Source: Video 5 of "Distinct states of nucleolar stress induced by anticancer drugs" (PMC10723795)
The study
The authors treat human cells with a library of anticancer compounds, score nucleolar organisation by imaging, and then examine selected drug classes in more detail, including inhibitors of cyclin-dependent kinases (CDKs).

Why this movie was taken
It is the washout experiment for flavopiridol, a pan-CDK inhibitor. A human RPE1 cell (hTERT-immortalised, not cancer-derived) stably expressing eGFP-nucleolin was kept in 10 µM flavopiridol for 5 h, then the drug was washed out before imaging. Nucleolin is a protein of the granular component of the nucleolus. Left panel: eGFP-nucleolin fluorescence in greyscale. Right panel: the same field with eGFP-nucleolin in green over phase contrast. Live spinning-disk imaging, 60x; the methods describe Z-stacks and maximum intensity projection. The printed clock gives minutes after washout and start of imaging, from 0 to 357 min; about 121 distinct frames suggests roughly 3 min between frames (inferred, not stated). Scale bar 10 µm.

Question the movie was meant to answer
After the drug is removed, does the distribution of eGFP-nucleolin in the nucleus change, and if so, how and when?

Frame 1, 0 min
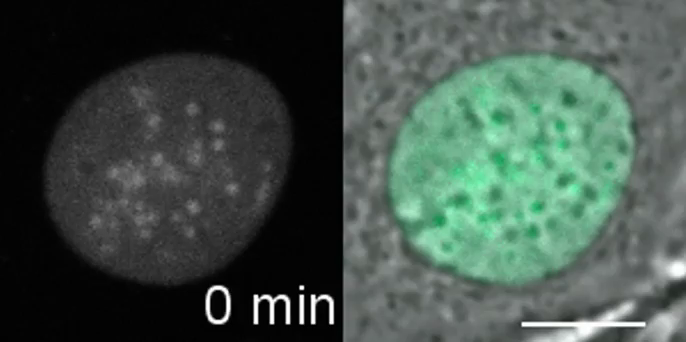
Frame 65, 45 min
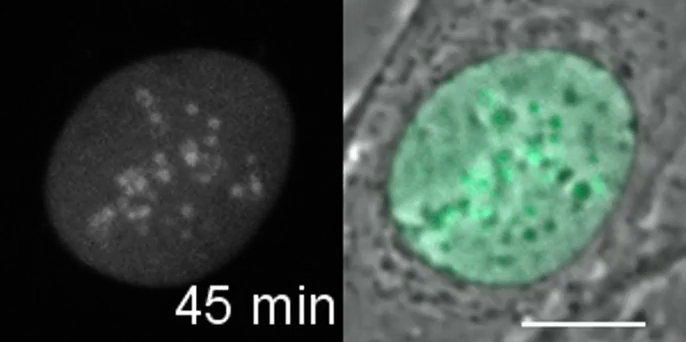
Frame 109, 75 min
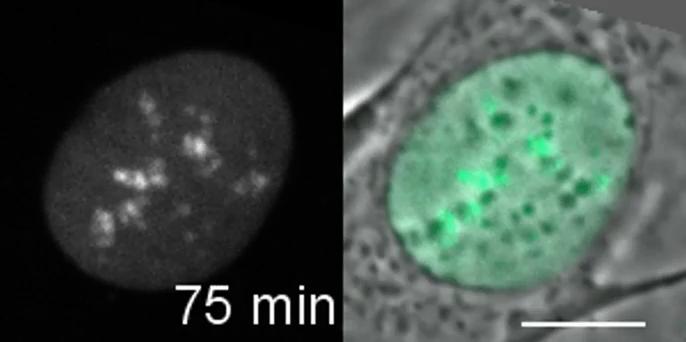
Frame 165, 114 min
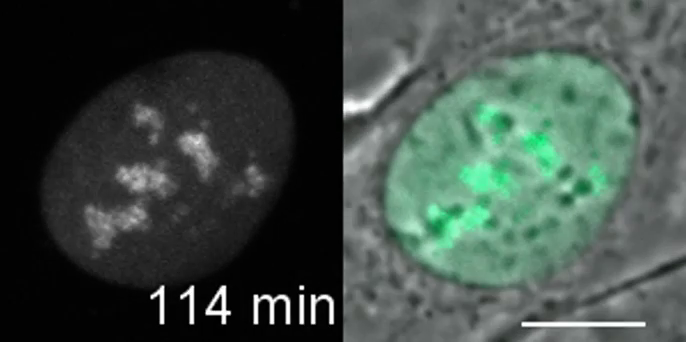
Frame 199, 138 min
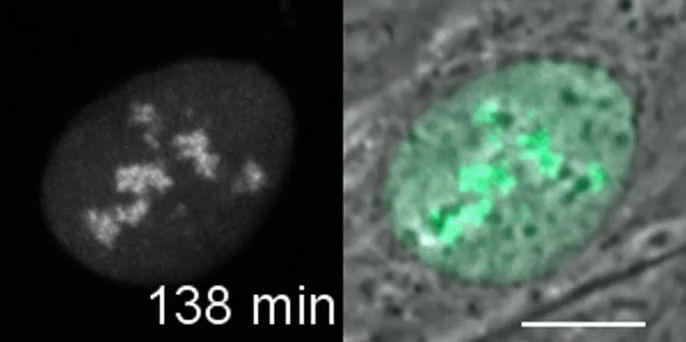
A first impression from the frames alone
A dense body and a nucleolin patch start side by side and later coincide. Seen: the body enlarges and darkens by 45 min with only a weak nucleolin focus, is partly covered by about 150 min and lies within bright nucleolin by 264 min. Inference: two nucleolar materials separated by CDK inhibition may re-mix hours after nucleolin begins to regather, so phase density and nucleolin content would recover on different clocks. Stacking in depth could give the same projection.

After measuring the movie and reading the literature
Dense nucleolar leftovers meet regrowing nucleolin patches late
In one cell recovering from a drug that breaks up the nucleolus, dense leftover droplets sat beside growing patches of the protein nucleolin, and four of the five that could be followed later lay inside those patches, after roughly two to four and a half hours.

Three decisive tests are missing: no z-sections, no rDNA or NPM1 marker, and no quantitative phase during washout. All statements below come from one cell.

Flavopiridol takes the nucleolus apart. In other cells of this paper, UBF strings move off round, phase-dark bodies, and nucleolin fades from droplets that remain phase-dark. Video 5 shows what follows when the drug is removed.

The reported pair is real. Near the right nuclear edge a phase-dark body grows over the first 45 min, apparently as small bodies join. It keeps 1.7-2 times nucleoplasmic nucleolin until about 220 min, while a patch 15-25 pixels away rises from 2 to about 4. A dark link appears at about 225-234 min, and the nucleolin outline covers the body from about 264 min to the end. Its own end of the dark mass reaches only 2.3-2.5, so entry is partial.

Is it general within the nucleus? Of 13 bodies segmented at 54 min, only five could be followed usefully. All five began beside a patch with nucleolin at or below 2.0. Four of five later lay inside nucleolin, at about 108, 126, 216-234 and 264 min; the fifth was still poor at 210 min, when its track became unreliable. The best repeat, body 7, held 1.1-1.4 through 162 min and reached 4.8 at 252 min, still phase-dark.

Depth matters unequally. If the fluorescence is a maximum projection, a nucleolin-poor body cannot hide a bright layer, so early separation is genuine. Final overlap could still be stacking.

Measurements against the first reader's interpretation must be stated. Joining times are spread, and two of five bodies join early, so there is no single late clock. The right patch became phase-dark before contact, but the largest nucleolar mass stayed mostly pale in phase. Whole-nucleus correlation showed no clear remixing trend. Phase contrast here is therefore not a measure of density recovery. Separation followed by coincidence is supported; re-mixing and separate density clocks are not shown.

My inference is that nucleolin returns to reactivated rDNA and that neighbouring droplets are taken up at various times. The paper reports droplets and reversibility and shows this cell without phase; the passages read do not follow droplet fate. Granular-component separation under DRB, return to retained structures after osmotic stress and prenucleolar bodies are known. What remains new is body-by-body timing in one cell: a new case of a known kind.

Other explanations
1. Late overlap is only stacking in depth. For: no z data; entry into body 9 is partial. Against: a dark link precedes nucleolin spread, overlap persists to 356 min while the nucleus changes shape, and 4 of 5 usable bodies do it. In-plane movement cannot exclude stacking. About 30% for the coincidence step.
2. The old body dissolves and the patch makes a new dark mass. For: the right patch darkens while separate, at about 140-153 min, and the tracker jumps near 258 min. Against: two lobes remain and dark area stays about 350-450 px; body 7 stays dark while nucleolin arrives, apart from a dip to -35 at 234 min. About 20%.
3. The bodies are speckles, Cajal bodies or other phase texture. Body 9 carries 1.7-2x nucleolin and similar bodies arise from nucleoli in Videos 3 and 4, but body 7 had only 1.1-1.4x, so it is less secure. About 15%.
4. Display artefact. Registration, clipping and focus were checked for body 9; chroma blocks do affect phase inside bright patches. Under 5% for the separation; substantial for patch phase values.

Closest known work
PMC10723795 (source; passages read) is nearest: same cell, drug, droplets and reversibility. Left as new: body-by-body position and timing of nucleolin entry after washout.
PMC13743745 (opened, passages read): DRB breaks the granular component (NPM, nucleolin) into a necklace with FC unaffected, citing Louvet 2005. Same separation; fixed cells, no washout in the passages.
PMC9813255 (opened, passages read): nucleolin and fibrillarin return to areas retaining PQBP5 after osmotic stress. Same return to a retained structure; different stress and anchor, no phase-dense droplets followed in the passages.
PMC6199852 (opened, passages read; Leishmania): background on prenucleolar bodies feeding active rDNA after mitosis, citing Savino 2001 and Muro 2010, not opened.
From memory, untested: Sirri 2002, Louvet 2006; checks tried guessed ids and failed.

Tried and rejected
General claim that dense remnants are bypassed: narrowed, because bodies 6 and 11 gain nucleolin by about 108-126 min. Claim that density and nucleolin recover on separate clocks: not supported by the patch census. Upper body's repeat of late joining: not shown; at 288-309 min a dark body there is partly outside the nucleolin outline. Whole-nucleus phase/GFP correlation shows no clear trend (-0.22 to -0.42; rotated control -0.02 to -0.12), so it does not show remixing, and the nucleolin-poor body fraction is still 0.50 at 294 min (0.75 at 0 min), although nucleolin-poor dark area fell; the threshold picks up other texture. Rejected tracks: body 9 after 258 min, body 2 after 225 min, and 8 of 13 census tracks. Ten searches found no droplet-fate paper, open titles and abstracts only.

